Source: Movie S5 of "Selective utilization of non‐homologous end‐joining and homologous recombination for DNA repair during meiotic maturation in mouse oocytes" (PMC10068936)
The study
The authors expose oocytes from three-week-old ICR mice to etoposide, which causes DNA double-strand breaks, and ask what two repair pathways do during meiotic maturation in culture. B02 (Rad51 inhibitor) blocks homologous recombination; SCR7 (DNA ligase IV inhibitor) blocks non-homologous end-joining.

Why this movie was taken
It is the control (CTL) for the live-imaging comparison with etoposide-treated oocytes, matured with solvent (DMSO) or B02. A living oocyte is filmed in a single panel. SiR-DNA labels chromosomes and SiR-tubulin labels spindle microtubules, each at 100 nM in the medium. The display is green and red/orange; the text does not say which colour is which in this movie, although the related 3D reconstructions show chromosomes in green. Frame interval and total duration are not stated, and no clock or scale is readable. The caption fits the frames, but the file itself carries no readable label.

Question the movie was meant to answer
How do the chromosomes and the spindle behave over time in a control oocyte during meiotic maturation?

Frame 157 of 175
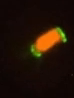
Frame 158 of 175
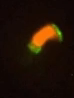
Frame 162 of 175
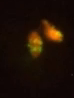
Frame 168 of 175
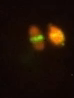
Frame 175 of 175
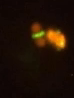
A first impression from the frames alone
The dense central-spindle signal is inherited almost entirely by the probable polar body. Seen: one near-saturated SiR-tubulin midzone spans both homologue sets through frame 160. One step later almost all the bright signal is on the probable polar-body side. The retained set has only a dim bipolar spindle, about as dim as metaphase I, with no bright remnant. The inequality lasts to frame 175, and both bodies are in the same images, so display gain cannot explain it. Known: a furrow cutting a midzone near its middle should leave remnants on both sides. Inference: either the cut is placed close to the retained set, or the oocyte half is dismantled much faster, for example because CDK1 activity returns in the oocyte but not in the polar body. The midzone could thus act as an asymmetric microtubule store discarded with the polar body.

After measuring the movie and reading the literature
Egg clears its division microtubules; polar body doesn't
In the one control mouse egg filmed, the bright microtubule bundle left from the first division is shared roughly evenly until the cut; then the egg's part drops within one image step to a dim new spindle while the probable polar body's part stays bright.

This report rests on one control oocyte. The tests that would settle the cause (unsaturated three-dimensional tubulin, a membrane marker, photoactivation, a CDK1 sensor) could not be run.

At the end of meiosis I a mouse oocyte divides very unequally. A dense microtubule bundle, the midzone, spans the two chromosome sets until the polar body is cut off. The first reader noticed that the bright bundle seemed to go almost entirely to the polar body.

The contrast is real. In the control the retained chromosomes sit on a dim bipolar spindle from frame 162, while the other body stays near saturation. After subtracting background and chromosome bleed, the oocyte spindle is as dim as in metaphase I (p95 109-126 against 105-123), and bright pixels number 0 in the oocyte and 212 in the polar body at frame 173. Both are in one image, so gain is not the cause.

'Inherited almost entirely' is too strong. Frame 161, which the reader was not shown, is bent and bright on both sides. The polar-body half holds about half of the signal up to then (0.49-0.55 in the last three images) and 0.60 just after. The share reaches 0.74 because the polar body's signal rises from 36k to 52k units and the oocyte's falls. A late rise cannot be inheritance; it may be regrowth, dye uptake, rounding or focus.

If the cut lay next to the retained chromosomes, the polar body should have gained. Instead it lost 11%, the oocyte half lost 34%, and the total fell, though clipping and a split error of 0.08 limit this. The polar body's tail points to the former bend, mid-bundle, and others report furrowing midway along this spindle. I favour fast dismantling on the oocyte side. Published work fits: inhibiting CDK1 at this transition leaves a persistent central spindle. A CDK1 difference in these cells is inference. The 'discarded store' is not supported.

Repetition is mixed. Final inequality recurs in 2 of 3 treated oocytes, the one-step loss in 1 of 3. S8 goes from 0.57 to 0.90, but with defocus and a 19% far-side gain. S6 was unequal before separation (0.72) and unchanged just after (0.71), reaching 0.82 later. S7 ends with both bodies dim, against a general rule.

The source paper shows the contrast in Figure 5A at 12 and 14 h but, in the passages read, does not describe it. The nearest paper, PMC4418673, covers oocyte central-spindle clearance; egg-polar body midzone asymmetry is published in another form, with more growing ends on the egg side. What is left as new is a two-sided comparison in one oocyte: modest.

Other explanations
1. Cut placed close to the retained chromosome set, so the PB inherits nearly the whole midzone (about 10%). Against, in the control: the PB half would have to jump towards the total (about 77k at 161), but is 36k at 162; the PB tail points to mid-midzone; PMC6168559 reports mid-spindle furrowing. For: S8's far side gains 19% and S6 is unequal before separation, so it may apply in treated oocytes.
2. Oocyte-side microtubules slide or are pulled into the PB before the cut (about 7%). Against: the total falls and the PB does not gain in that step. Clipping prevents full exclusion.
3. Optics: the oocyte remnant is out of focus, or the PB is compact or end-on (about 13% as main cause; likely contributor). For: the PB sum changes as it rounds up and rotates, and S8's retained set blurs when it dims. Against: the Methods name a CCD on an inverted microscope and no confocal, so out-of-focus light should appear as haze, and none of that brightness surrounds the control oocyte's sharp spindle.
4. Display gain or saturation (about 2% as main cause). Both bodies share each image and the background is constant, but clipping makes the ratios inexact.
5. Dye effect (about 3% as main cause): SiR-tubulin enters or is retained more in the PB, or stabilises its microtubules. It could explain the rise from 36k to 52k; untested.
6. A microtubule store deliberately discarded with the PB: not supported, since about half of the signal was on the oocyte side just before the cut and a new spindle forms at once.

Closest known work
Nearest: PMC4418673 (opened): after PB extrusion control mouse oocytes have a typical bipolar spindle; nicotinamide or the CDK1 inhibitor flavopiridol leaves a persistent central spindle between oocyte and PB (33 of 38 with flavopiridol at 9 h). Same: links central-spindle clearance to CDK1 at the MI-MII transition. Differs: fixed cells, and the passages read do not compare tubulin in the two halves. Left as new: only the two-sided live comparison, in one control oocyte.
PMC10654508 (opened): egg/PB asymmetry of midzone microtubules (ball on egg side, socket on PB side), more EB3 on the egg side, SiR-tubulin live imaging to MII, midbody remnant between egg and PB. Differs: midbody shape and growth, not unequal survival; its EB3 excess is in the opposite direction, though earlier and for growing ends.
PMC6168559 (opened): SiR-tubulin live imaging, furrow midway along the spindle. Differs: no post-cut comparison found in the passages read.
PMC6680117 (opened): anaphase I to metaphase II chromosomes live, first PB called deteriorating; no comparison of the two tubulin pools in the passages read.
PMC6063951 and PMC11876699 (abstract openings only): spindle or midzone asymmetry in other settings.

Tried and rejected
Repeated frames: found and removed, since they make the inequality look longer observed than it is. Colour bleed: tested with three unmixing ratios, same direction. Saturation: counted; makes pre-cut sums lower limits. Loss of focus or splice at 161-162: 161 is a natural bent intermediate. Identity of the two bodies: faint green cytoplasm in averaged frames outlines the control oocyte, and the retained set later aligns on a bipolar spindle; a membrane is not visible, so 'polar body' remains inferred. The axis-midpoint split jitters by about 0.08, so exact equality before the cut is not claimed. Frame interval: about 93 images over roughly 14 h of the figure gives around 10 min per image, inferred only. S7 shares (0.61-0.77) are not used because the bodies overlap; its peak brightness is reported as counter-evidence. S6-S8 used hand-placed dividing lines, so their shares are approximate. Generality across oocytes: not claimed.

